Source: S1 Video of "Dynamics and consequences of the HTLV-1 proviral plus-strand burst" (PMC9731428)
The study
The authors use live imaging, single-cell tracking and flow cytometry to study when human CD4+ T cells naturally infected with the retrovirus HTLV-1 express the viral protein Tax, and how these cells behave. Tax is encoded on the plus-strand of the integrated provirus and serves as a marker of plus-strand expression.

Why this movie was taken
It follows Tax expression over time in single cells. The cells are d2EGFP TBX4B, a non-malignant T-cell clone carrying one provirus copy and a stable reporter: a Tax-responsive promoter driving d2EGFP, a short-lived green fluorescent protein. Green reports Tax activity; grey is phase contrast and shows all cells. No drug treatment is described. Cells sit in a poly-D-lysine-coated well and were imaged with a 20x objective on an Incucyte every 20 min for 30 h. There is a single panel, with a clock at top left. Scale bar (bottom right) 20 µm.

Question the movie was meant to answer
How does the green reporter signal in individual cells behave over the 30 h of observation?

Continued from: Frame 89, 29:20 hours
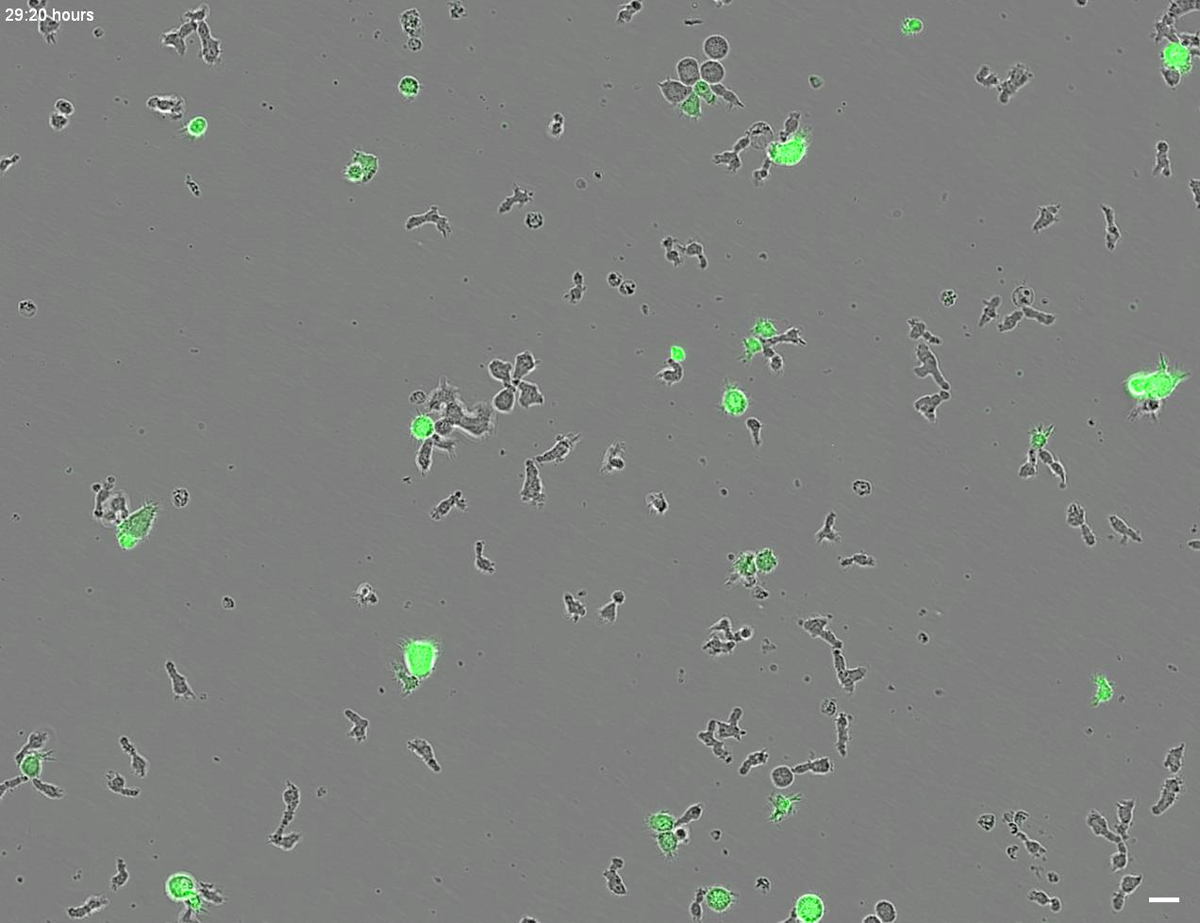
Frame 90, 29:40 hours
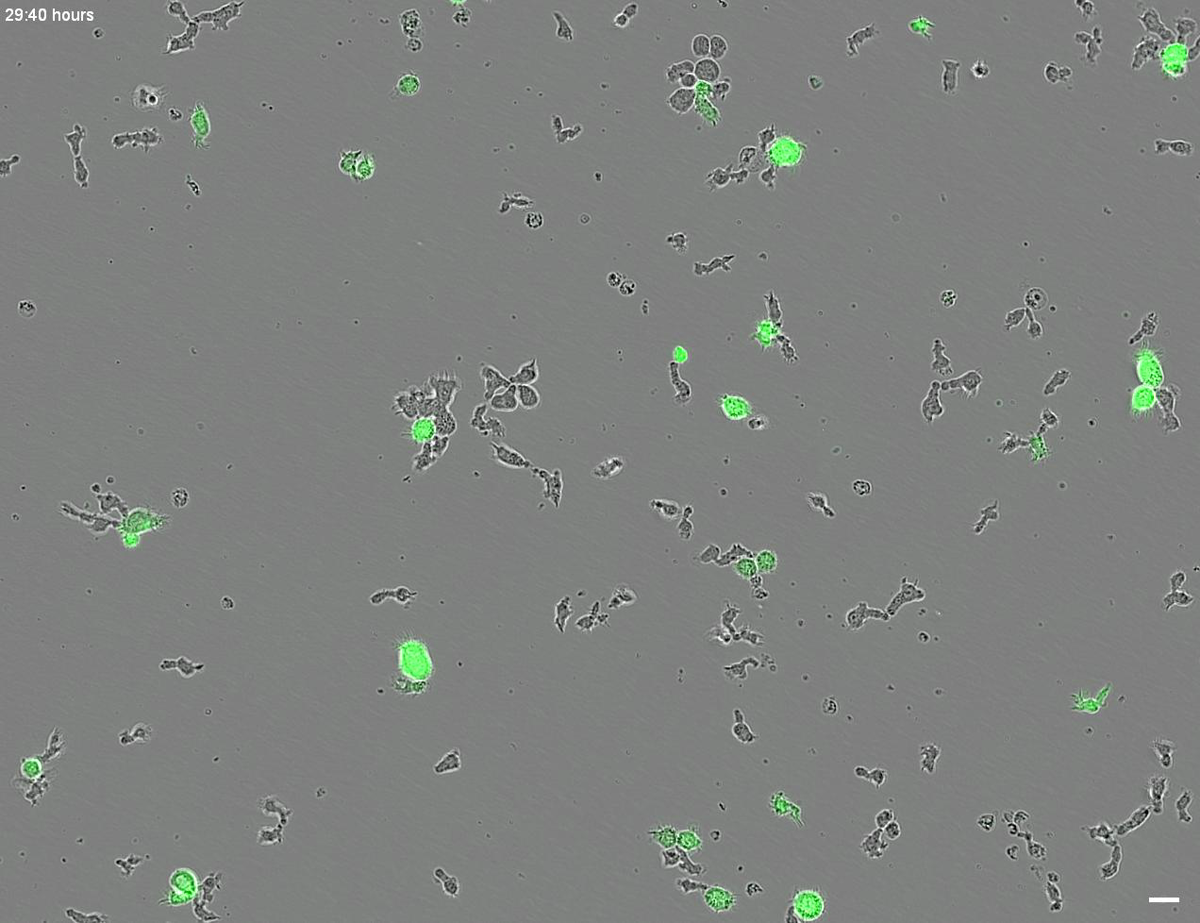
Tax-driven reporter synthesis continues in the right-edge sisters: they part again into two very bright bodies, one elongated and one rounder, each separately outlined. Their repeated merging and parting supports adhesion or overlap rather than fusion. More than ten hours after division, inherited d2EGFP alone should be nearly gone, yet their combined signal exceeds the mother's.

In the cluster near the top, one of the round, silent cells is replaced by two smaller bodies side by side, probably its daughters, with no detectable reporter in either. A second round one, attached to the expressing pair, is also replaced by a ragged cell and a smaller body and may have divided. This supports the earlier suspicion of mitosis and shows silence carrying through division once more.

Expressing cells keep remodelling: one on the right extends long processes, and one at the upper left changes from compact to elongated and spiky. No cell switches on or off in this 20 min. So far this movie shows long bursts whose strength drifts over hours, with rare initiation and several declines, some of which reversed.

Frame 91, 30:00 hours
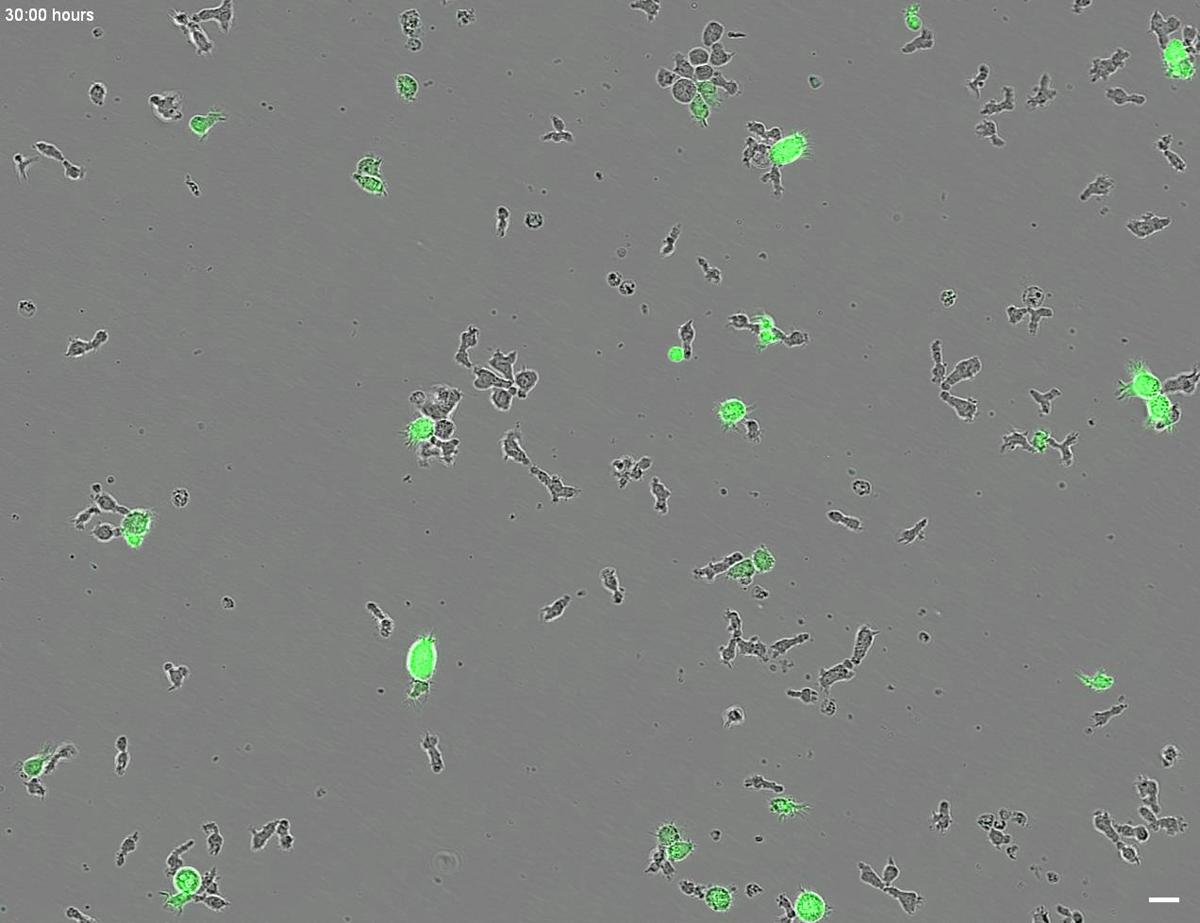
Established Tax bursts carry on to the end of the recording, with no switch-on or switch-off in these last 20 min. That is too short for d2EGFP to report much change, so the evidence for continuing synthesis remains the right-edge sisters, both very bright more than ten hours after dividing. The expressing cell at the top edge probably crawled out, because it vanishes too fast for reporter decay.

In the cluster near the top, another round silent cell is replaced by two bodies, probably daughters, again without reporter.

Cell shape and contacts change much faster than reporter signal. The upper right-edge sister sends out a tuft of long protrusions, while the motile expressing cell on the right pulls in its long processes and becomes compact with a spiky end. Two other expressing cells on the right each keep two silent partners as these swing to opposite sides, again suggesting firm but pivoting adhesion.

Over 30 h, then, single cells rarely switch fully on or off, but Tax output is not constant. It rises steadily in some, falls in a few, and in several dips for hours and recovers, often with a division along the way.

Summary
These CD4+ T cells share one provirus integration, yet Tax output differs between cells and changes slowly within each. Tax amplifies its own plus-strand transcription (known from other work) and here also drives short-lived d2EGFP. At 00:00 roughly a fifth of cells carry reporter. Most that stay in view still carry it at 30:00, so Tax is probably made throughout, since existing d2EGFP should halve about every two hours. Its level is not steady: it rises steadily in many (about threefold in the right-edge cell and its daughters), dips and recovers in at least four, and falls in a few, including a small bright cell at the upper left that peaks near 20:00 and drops to about 40% by 30:00. Total reporter in view rises about 1.6-fold. One cell near the bottom edge has at most a faint trace at first, none by about 09:00, and clearly switches on from about 15:40.

Both states divide. Silent pairs stay without detectable reporter; expressing pairs keep it. Expressing cells move about half as far as silent ones in 20 min (median 2.4 against 5.1 µm) and gather silent partners, although some crawl quickly with partners attached.

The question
Largely answered. Over 30 h, single-cell reporter seldom switches fully on or off, but waxes and wanes over many hours, out of step between cells. Four nearly stationary cells show it, by signal summed over each cell or its daughters. A round, spiky cell near the top falls to 40% of its start by 08:20, then more than doubles it. The spiky cell near the centre falls to a tenth at 10:00 and ends above threefold. A stretched cell near the bottom falls to half at 10:40 and ends near double. An elongated cell near the top falls to 7% at 20:20 and regains its start. Fixed debris keeps constant signal, so these are not imaging effects. Initiation is rare. Most bursts began before the recording or outlast it, some cells leave the field, and saturation hides part of the brightest changes, so full burst length remains unmeasured.

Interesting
1. Tax expression persists through division. The right-edge sisters' combined reporter ends about half as high again as the mother's more than ten hours after separating, so inheritance cannot explain it. Each expressing division seen comes during or after a rise or partial recovery in signal, fitting reports that plus-strand-high cells are more often in S or G2/M (PMC5645716) and that this clone raises mitotic genes in mid-burst (PMC9135347), though silent cells divide too. Confident in persistence; test the link with a cell-cycle reporter.

2. A fading burst often recovers. Reporter nearly disappears in two cells and returns, as if residual Tax could restart its positive feedback. Confident in the dips; the cause is a guess. Test with MS2-tagged plus-strand RNA and brief Tax depletion.

3. Two cells seem to fail cytokinesis: a silent one (two bodies at 12:00, one at 14:00) that switches on about two hours later, and a bright one (two bodies at 20:40, one at 21:20). Moderately confident, since overlap can mimic fusion; label nuclei, and count more cells before linking this to Tax.

4. Silent cells gather at expressing cells, often at one end, and these contacts pivot and rearrange. Tax-raised ICAM-1 (PMC3185711) binding LFA-1 might explain this and could favour viral transfer. Confident in the contacts, not the cause: silent cells also form rosettes. Block ICAM-1 or LFA-1 and compare contact times.

